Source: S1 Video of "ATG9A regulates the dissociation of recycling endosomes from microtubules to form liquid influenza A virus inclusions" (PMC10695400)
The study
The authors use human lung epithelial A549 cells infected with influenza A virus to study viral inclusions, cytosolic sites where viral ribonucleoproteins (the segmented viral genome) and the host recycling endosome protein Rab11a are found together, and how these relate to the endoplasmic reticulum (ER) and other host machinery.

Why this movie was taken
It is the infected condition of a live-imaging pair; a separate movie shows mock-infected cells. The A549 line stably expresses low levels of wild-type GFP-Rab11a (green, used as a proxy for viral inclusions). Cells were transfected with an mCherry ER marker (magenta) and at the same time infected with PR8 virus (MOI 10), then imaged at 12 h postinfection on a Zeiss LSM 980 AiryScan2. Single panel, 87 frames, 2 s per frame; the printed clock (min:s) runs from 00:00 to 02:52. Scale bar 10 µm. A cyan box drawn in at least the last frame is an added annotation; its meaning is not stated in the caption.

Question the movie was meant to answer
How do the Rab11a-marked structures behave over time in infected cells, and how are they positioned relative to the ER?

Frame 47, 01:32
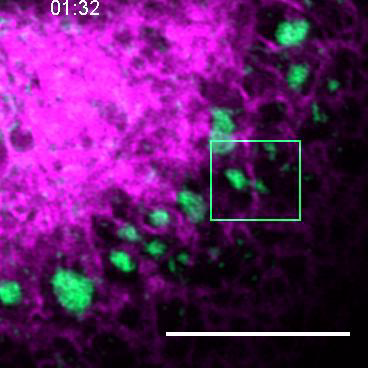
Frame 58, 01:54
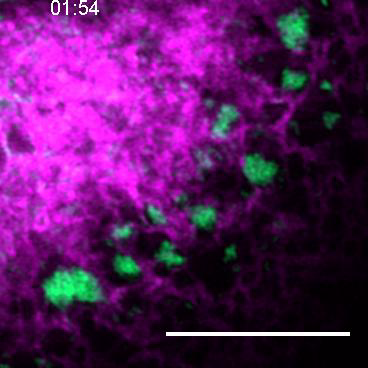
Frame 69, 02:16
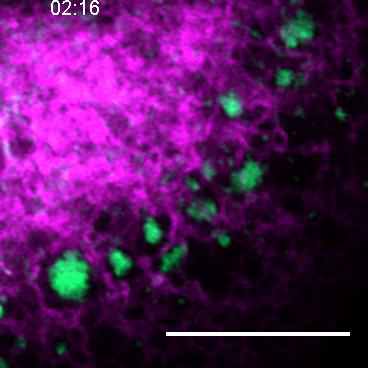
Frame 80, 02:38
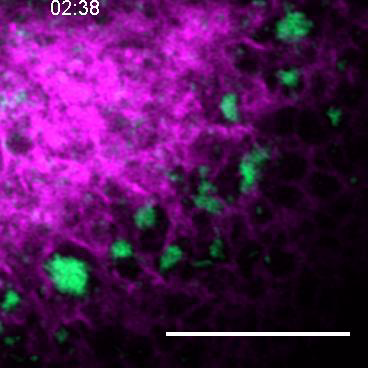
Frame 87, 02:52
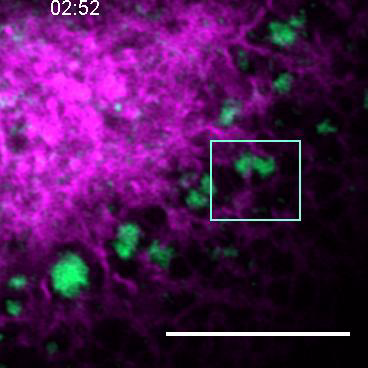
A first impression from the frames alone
A gap with little ER signal surrounds the largest inclusion once it becomes round, with ER tubules arcing along its outer edge. Seen: around the time the body rounds (about 02:06-02:16), a dark rim a few tenths of a micrometre wide separates it from the ER. Single tubules curve parallel to its surface at 02:16, 02:22 and 02:26, and a rim is still present at 02:52. At 00:58-01:22 and 01:38-01:56 the same body has no comparable continuous rim. Known: direct ER contact sites are much narrower than this. Inference: the compact state may carry an ER-excluding layer (a vesicle coat, unlabelled membrane or polymer) or sit inside a pocket. The curved tubules would then be kept at a distance rather than wrapping it. Airyscan deconvolution or compression could deepen the rim.

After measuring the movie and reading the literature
Viral inclusion sits in an oversized ER pocket
In one flu-infected cell, the largest viral inclusion ends up loosely seated in an ER-poor pocket wider than itself, but the gap was there before it became round and is not a sign of the round state.

Influenza inclusions are vesicle-rich condensates lying beside the ER. The first reader proposed that the largest one gains an ER-free rim when it becomes round, perhaps an excluding layer. All of this concerns one inclusion in one cell and one movie.

The late rim is real in the video. In all 24 frames 64-87, ER just outside the body is below ER a micrometre away (mean 0.58); the same outline placed elsewhere gives 1.02. ER returns to 80% at about 0.47 µm, and ER tubules arc along the edge at frames 69-77.

The link to rounding is not supported. A 0.40 µm rim, ratio 0.68, exists at frames 35-47, when none was reported, and the rim is strong at frames 63-65 while the body is irregular. In 11 equally round frames up to 34 there was no rim (1.04), against 0.56 in 12 late round frames. Circularity does not predict the rim over the whole movie. In the reader's favour, there is a moderate link inside frames 30-87 and the rim is deepest as the body rounds; that link weakens with time removed and with a higher threshold. A merger near frames 24-28 makes the early body smaller.

The gap is too uneven for a fixed-width coat. A pure halo is unlikely because the same bright body lacked it earlier and other large inclusions mostly lack it, but raw data are needed to rule out some deepening.

A pocket larger than the body fits best. In frames 67-74 it covers about twice the body's area, and 58% of gap pixels had recently been Rab11a-positive against 12% of matched pixels. I suspected that ER is slow to refill vacated space. A constant-pixel, time-reversed control does not bear this out: in frames 59-72 ER is as low before the body arrives (0.63) as after it leaves (0.70), and the past-only deficit is clear in 1 of 6 epochs. Other inclusions disagree in direction. The pocket therefore surrounds and roughly accompanies the body; its cause is untested.

Mock cells have no inclusions and no second infected ER movie exists. The source uses this movie for contacts, fission and fusion of another inclusion; Figs 1, 2, 4, S1, S2 and S5 show no analysed gap. Earlier live work already reports inclusions beside, not overlapping, ER.

Conclusion: a real, variable ER-poor gap around one inclusion, present before rounding; a modest case of known ER-adjacent exclusion.

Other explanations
1. Fixed ER-excluding coat, polymer or unlabelled membrane formed on compaction (about 8%). For: deepest rim in frames 65-72; the pre-arrival/post-leaving symmetry also fits a zone that travels with the body. Against: no rim when equally round early (11 frames), rim when irregular, uneven width, some sectors touching ER. A coat below resolution is not excluded.
2. Deconvolution, bleed-through or compression halo (about 10% as main cause). For: Airyscan and compressed, colour-subsampled video. Against: same body, ratio 1.04 early and 0.56 late with similar GFP (90th percentile 254 vs 249; partly saturated), and other large inclusions 0.93; gap wide and off-centre. Some deepening likely.
3. Static ER hole, vacuole or other organelle beside the body (about 12%). For: 19-35 Rab11a-free ER holes per frame, many near 1 µm2. Against: pocket area follows body area (rho 0.74; changes 0.50), partly built in because the pocket includes the body.
4. Channel delay or shift. Best-fit offsets of other inclusions average 2.3 px, SD about 5 px, n=230: no consistent shift; capture order cannot be checked.
5. Delayed ER refilling: for and against under novel_case.

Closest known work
Nearest: PMC6456594 (opened): same lab; inclusions do not co-localise with ER, lie next to ER tubules and move with them in live cells. Same: ER-adjacent but non-overlapping. Left as new: only a measured, variable sub-micrometre gap around one inclusion.
PMC10695400 (source, opened): same movie; contacts, no gap measured.
PMC5680169 (opened): tubulated ER with coated vesicles in contact or close; fixed EM.
PMC12286409 (opened): ER sheets remodelled; no pocket in passages read.
PMC10088059 (opened): ER contacts P-bodies at molecular distance and marks fission; different condensates, opposite emphasis.
PMC6083906 (abstract only): ER remodelled around reovirus inclusions.

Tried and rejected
Roundness as trigger: equally round early frames lack a rim, irregular frames have one. Uniform layer: sector variability. Mask shrinkage through bleaching: relative thresholds agree. Channel shift: no consistent offset. Delayed refilling, my own earlier lead: first lag test confounded by the ER gradient; corrected test asymmetric in 1 of 6 epochs, and its refill curve used a shrinking pixel set; constant-set, time-reversed control symmetric. Mock rim values (1.07-1.25) not used as a control: green and ER overlap there and there are no inclusions.

